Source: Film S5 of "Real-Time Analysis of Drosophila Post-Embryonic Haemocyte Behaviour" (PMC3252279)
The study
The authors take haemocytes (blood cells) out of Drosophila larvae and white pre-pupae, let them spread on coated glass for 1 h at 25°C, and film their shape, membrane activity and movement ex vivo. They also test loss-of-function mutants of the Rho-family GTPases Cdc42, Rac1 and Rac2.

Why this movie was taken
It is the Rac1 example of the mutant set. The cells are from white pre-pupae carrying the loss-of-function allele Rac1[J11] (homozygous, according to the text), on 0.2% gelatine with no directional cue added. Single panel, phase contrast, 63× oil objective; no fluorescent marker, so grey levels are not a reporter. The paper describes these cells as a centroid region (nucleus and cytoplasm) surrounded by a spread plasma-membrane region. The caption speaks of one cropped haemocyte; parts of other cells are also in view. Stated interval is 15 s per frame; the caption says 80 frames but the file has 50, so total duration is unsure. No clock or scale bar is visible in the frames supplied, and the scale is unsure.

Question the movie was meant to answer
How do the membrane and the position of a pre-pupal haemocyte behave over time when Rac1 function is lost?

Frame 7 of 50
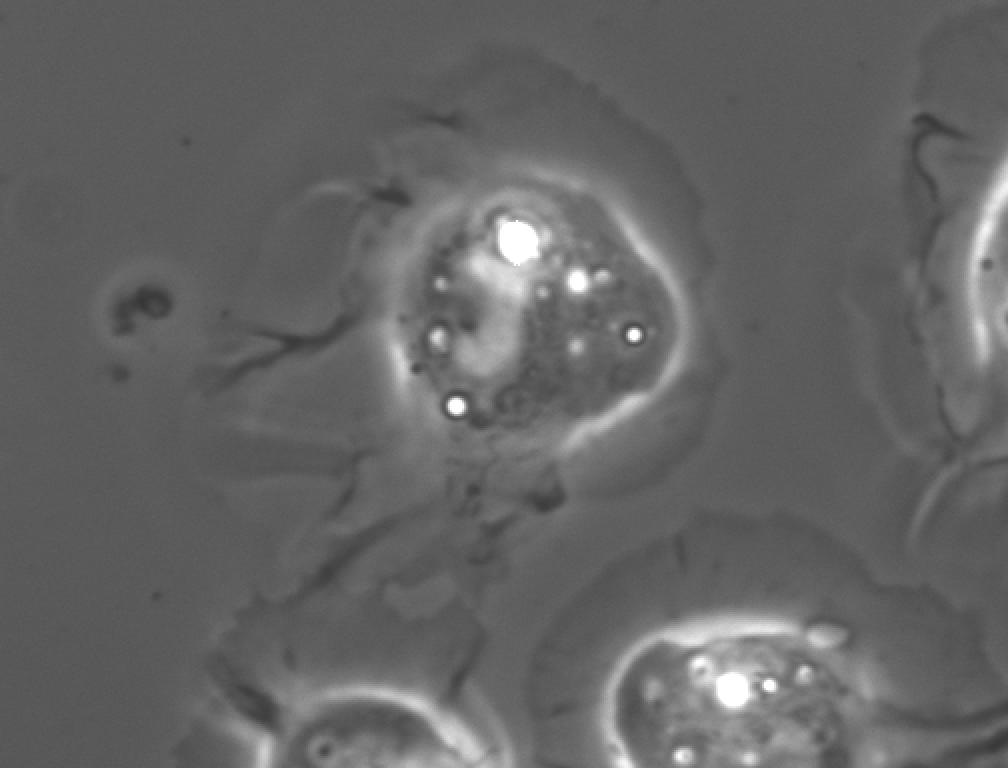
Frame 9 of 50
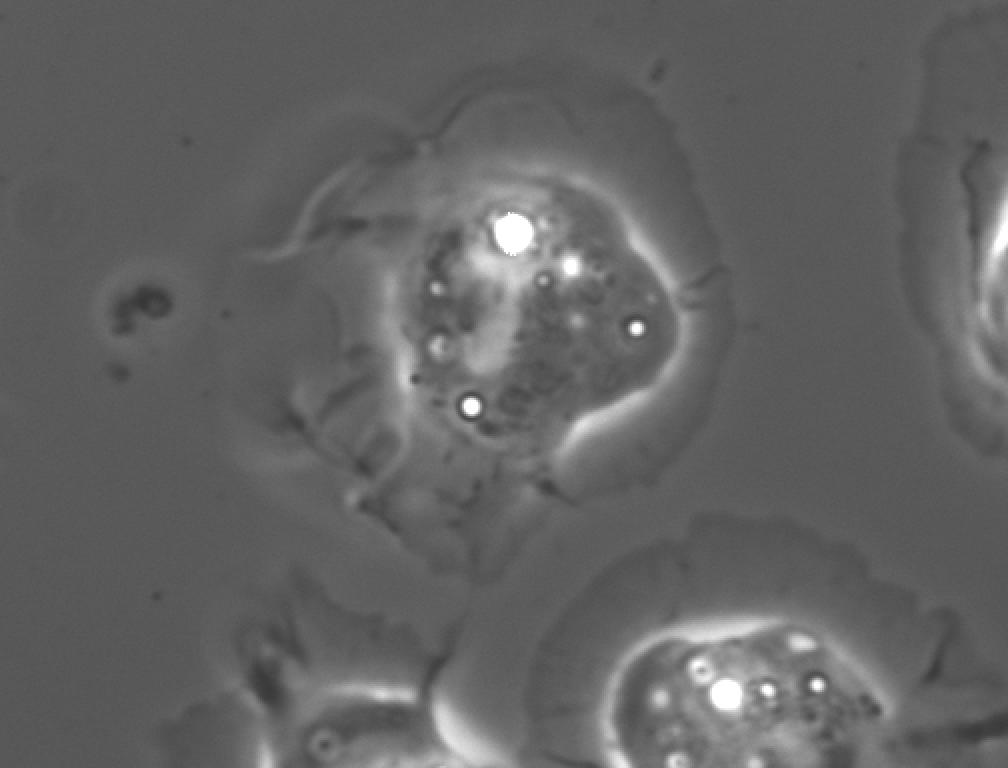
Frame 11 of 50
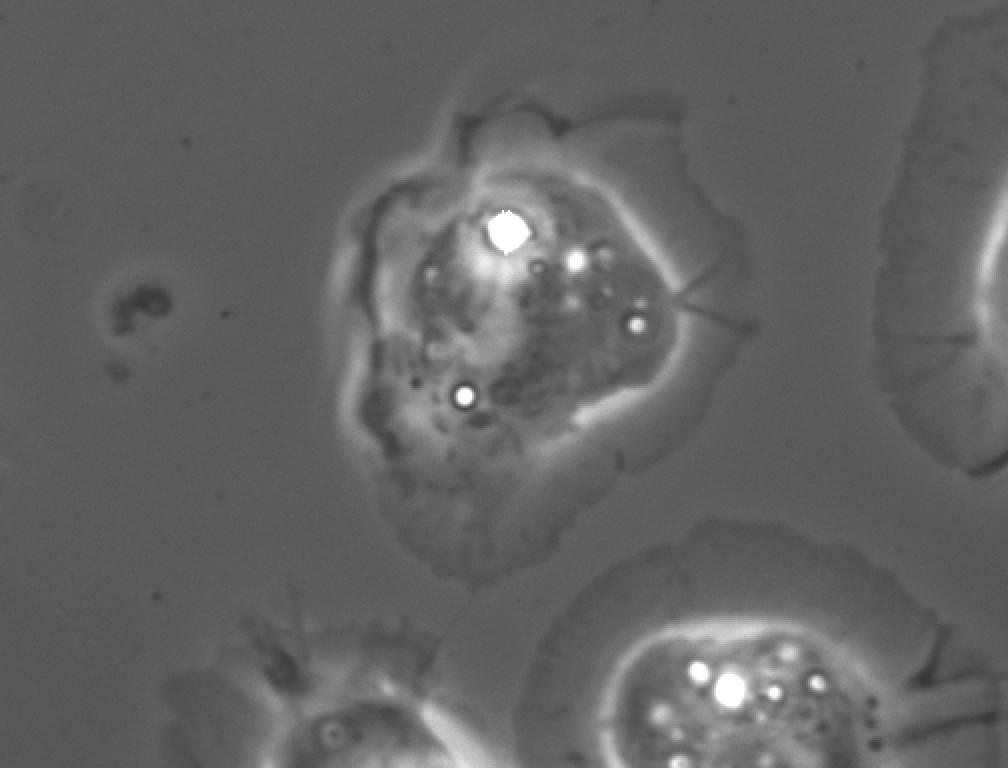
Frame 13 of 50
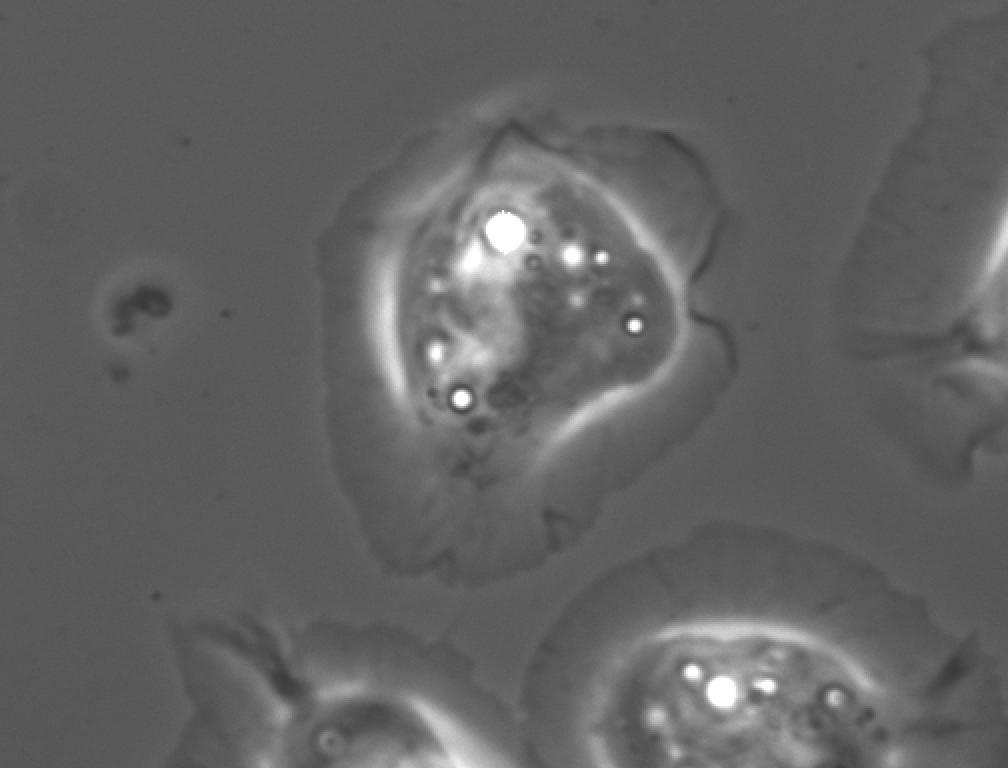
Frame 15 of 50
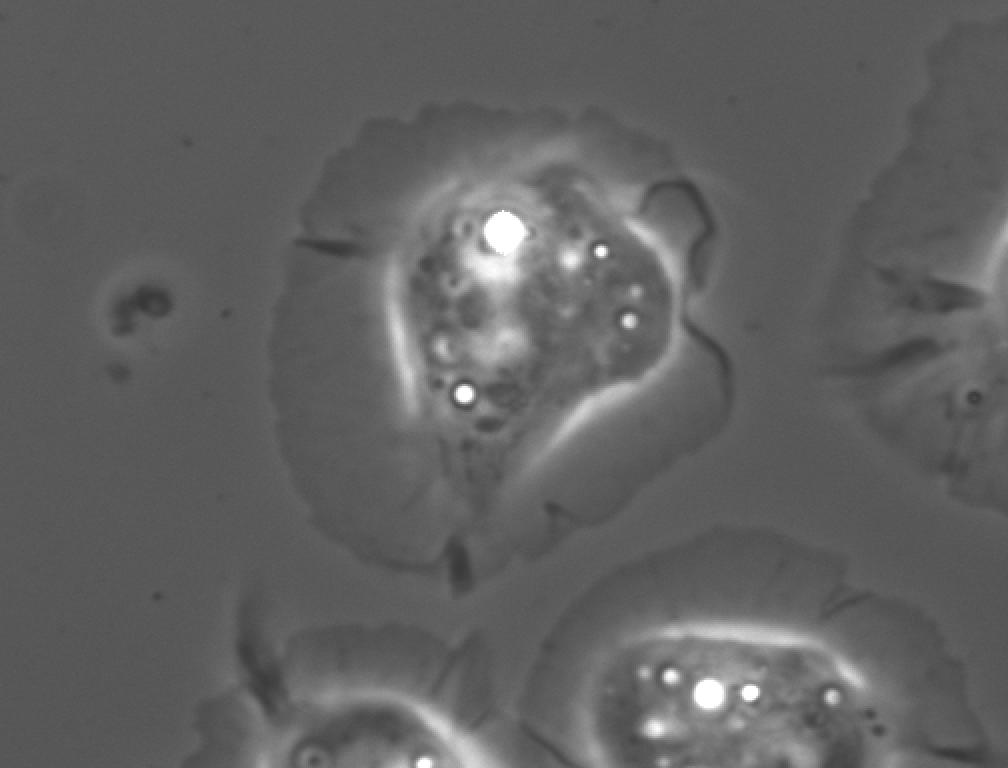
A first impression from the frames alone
Sawtooth cycle: steady spreading, then folds link within about one frame into a cable-like ridge that is gathered to the cell body. Seen: the away-facing sheet grows over many frames, then separate folds join into one continuous arc at about frames 10-11, 23-24 and 36-40. The spacing is about 12-14 frames, roughly 3 min at the stated interval. The upper pole collapses near frames 12, 23, 31-33 and 44-45. Spreading is gradual while ridge linkage is abrupt, and the next sheet emerges within 1-2 frames of most collapses. Inference: this looks more like a relaxation cycle than random ruffling. A sheet may grow until adhesion or membrane reserve fails, after which line tension gathers it. Phase contrast cannot separate myosin contraction, elastic recoil and an excitable Arp2/3 shutdown. The study's wild-type cell also collapses repeatedly, so the cycle need not depend on Rac1, though its period might.

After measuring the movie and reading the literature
Blood cell repeatedly spreads and gathers its skirt
A fruit-fly blood cell lacking Rac1 spreads its thin skirt and gathers it back as a fold several times in the film, but a normal cell does the same, so this looks like ordinary behaviour of these cells.

What cannot be tested comes first. Phase contrast cannot say why the sheet collapses, and too few cells exist to compare genotypes.

The central Rac1[J11] haemocyte repeatedly spreads a thin sheet and gathers it back into a circumferential fold. On the left this happens three times in 50 frames: folds join within one to two frames near frames 10 and 23, but the third gathering is slow, over about frames 33-40. A new sheet follows within about 1-3 frames. Drift, splicing and saturation do not explain this.

Three measurements go against the first reading. Timing is irregular: upper-rim autocorrelation peaks at lags 11 and 21, but there are four cycles, the angles were chosen after looking, and gaps reach 21 frames. The slow-growth, fast-collapse shape is not shown in this cell: on four angles the rim moves out at a median 12.9 and back at 12.2 px per frame, eight runs each. And three of four mutant cells in view cycle at some angle, while the lower-right neighbour keeps a nearly steady rim at the angles sampled. Some apparent suddenness on the left is the sheet lifting out of focus. The reader missed that the fold travels from left over the top to the upper right, with a lag of about four frames over 60 degrees.

The wild-type movie S1 settles the main question. Its central cell and one cropped neighbour spread and lose their sheets repeatedly, with straight folds gathered to the body. The cycle therefore does not require loss of Rac1. The Rac2 cell shows only local, irregular folds. S2 and S4 were viewed, not measured. A possible loss of asymmetry in the mutant does not hold up: counted the same way, wild-type and mutant speeds overlap, although an all-angle count had suggested a difference.

The best reading is the ordinary membrane cycle of a pre-pupal haemocyte. The source paper describes very active, ruffling cells and plots one peaked kymograph; for Rac1 it plots only migration. The nearest paper opened, on transient lamellipodia, already describes repeated formation and collapse, an arc at each retraction, lateral waves and a lamellipodium circling a fly cell. What remains new is only the cell type and genotype. Adhesion failure, membrane shortage, contraction and an excitable shutdown of actin growth all remain inference.

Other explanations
(a) Relaxation oscillator (sheet grows until adhesion or membrane reserve fails, then line tension). For: recurrence, visible slow-out/fast-back shape in wild type. Against: speeds are equal in this cell and 1 of 3 gatherings is slow. About 30%; untested.
(b) Excitable actin network with lateral travel. For: travel around the rim and a published model giving repeated collapse with arcs. Against: no actin signal. About 45%; overlaps with (a); untested.
(c) Irregular ruffling with only a minimum cycle time. For: intervals from about 5 to 21 frames and a near-static neighbour. Against: autocorrelation at lags 11 and 21. About 25%.
(d) Drift or focus artefact. Against: a check. Under 3% as a full explanation; it does exaggerate abruptness on the left.
(e) Rac1-specific phenotype. Against: present in wild type. About 5%.

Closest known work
NEAREST, opened: PMC3914813, Formation of Transient Lamellipodia. Same: whole lamellipodia repeatedly form and collapse, one actin arc forms per retraction, a new sheet follows at once; it cites lateral waves around spreading cells and a lamellipodium travelling round a PAK3-depleted Drosophila cell. Differs: a model fitted to epithelial cells at about 10 min per cycle. Left as new: only the case, a fly pre-pupal haemocyte, including Rac1[J11], at roughly 10-14 frames per cycle.
PMC7380942 (opened): RhoA/Rac1 oscillations in protrusion-retraction cycles; mammalian cancer cells with reporters.
PMC9201722 (opened): Drosophila haemocyte edge velocity maps, dynamic in controls and static after Arpc4 knockdown; no fold cycle seen in the passages read.
PMC3817791 (abstract only): Rac-deficient fibroblasts regain lamellipodia with any Rac member.
PMC3095607 (word search only): no match for lamellipod or ruffle.

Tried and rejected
Rim traces in checks jumped into background in wild type when the sheet vanished; those wild-type speeds and intervals are discarded. A check adds a body-edge fallback: it follows the visible wild-type rim but fails for the mutant at 70-110 deg, where the body halo hides the sheet. Retraction speeds depend on how the fallback is counted (wild-type 35 px/frame in a check, 13.6), so the 'three times faster' claim of my first draft is withdrawn. The a check speeds use runs picked by hand from a check. The ridge map in S1 and S6 is contaminated by halo bands and not used for timing. Neighbour kymographs were read by eye; those of the left wild-type neighbour partly show the central cell's sheet and are not counted. No conversion to micrometres.

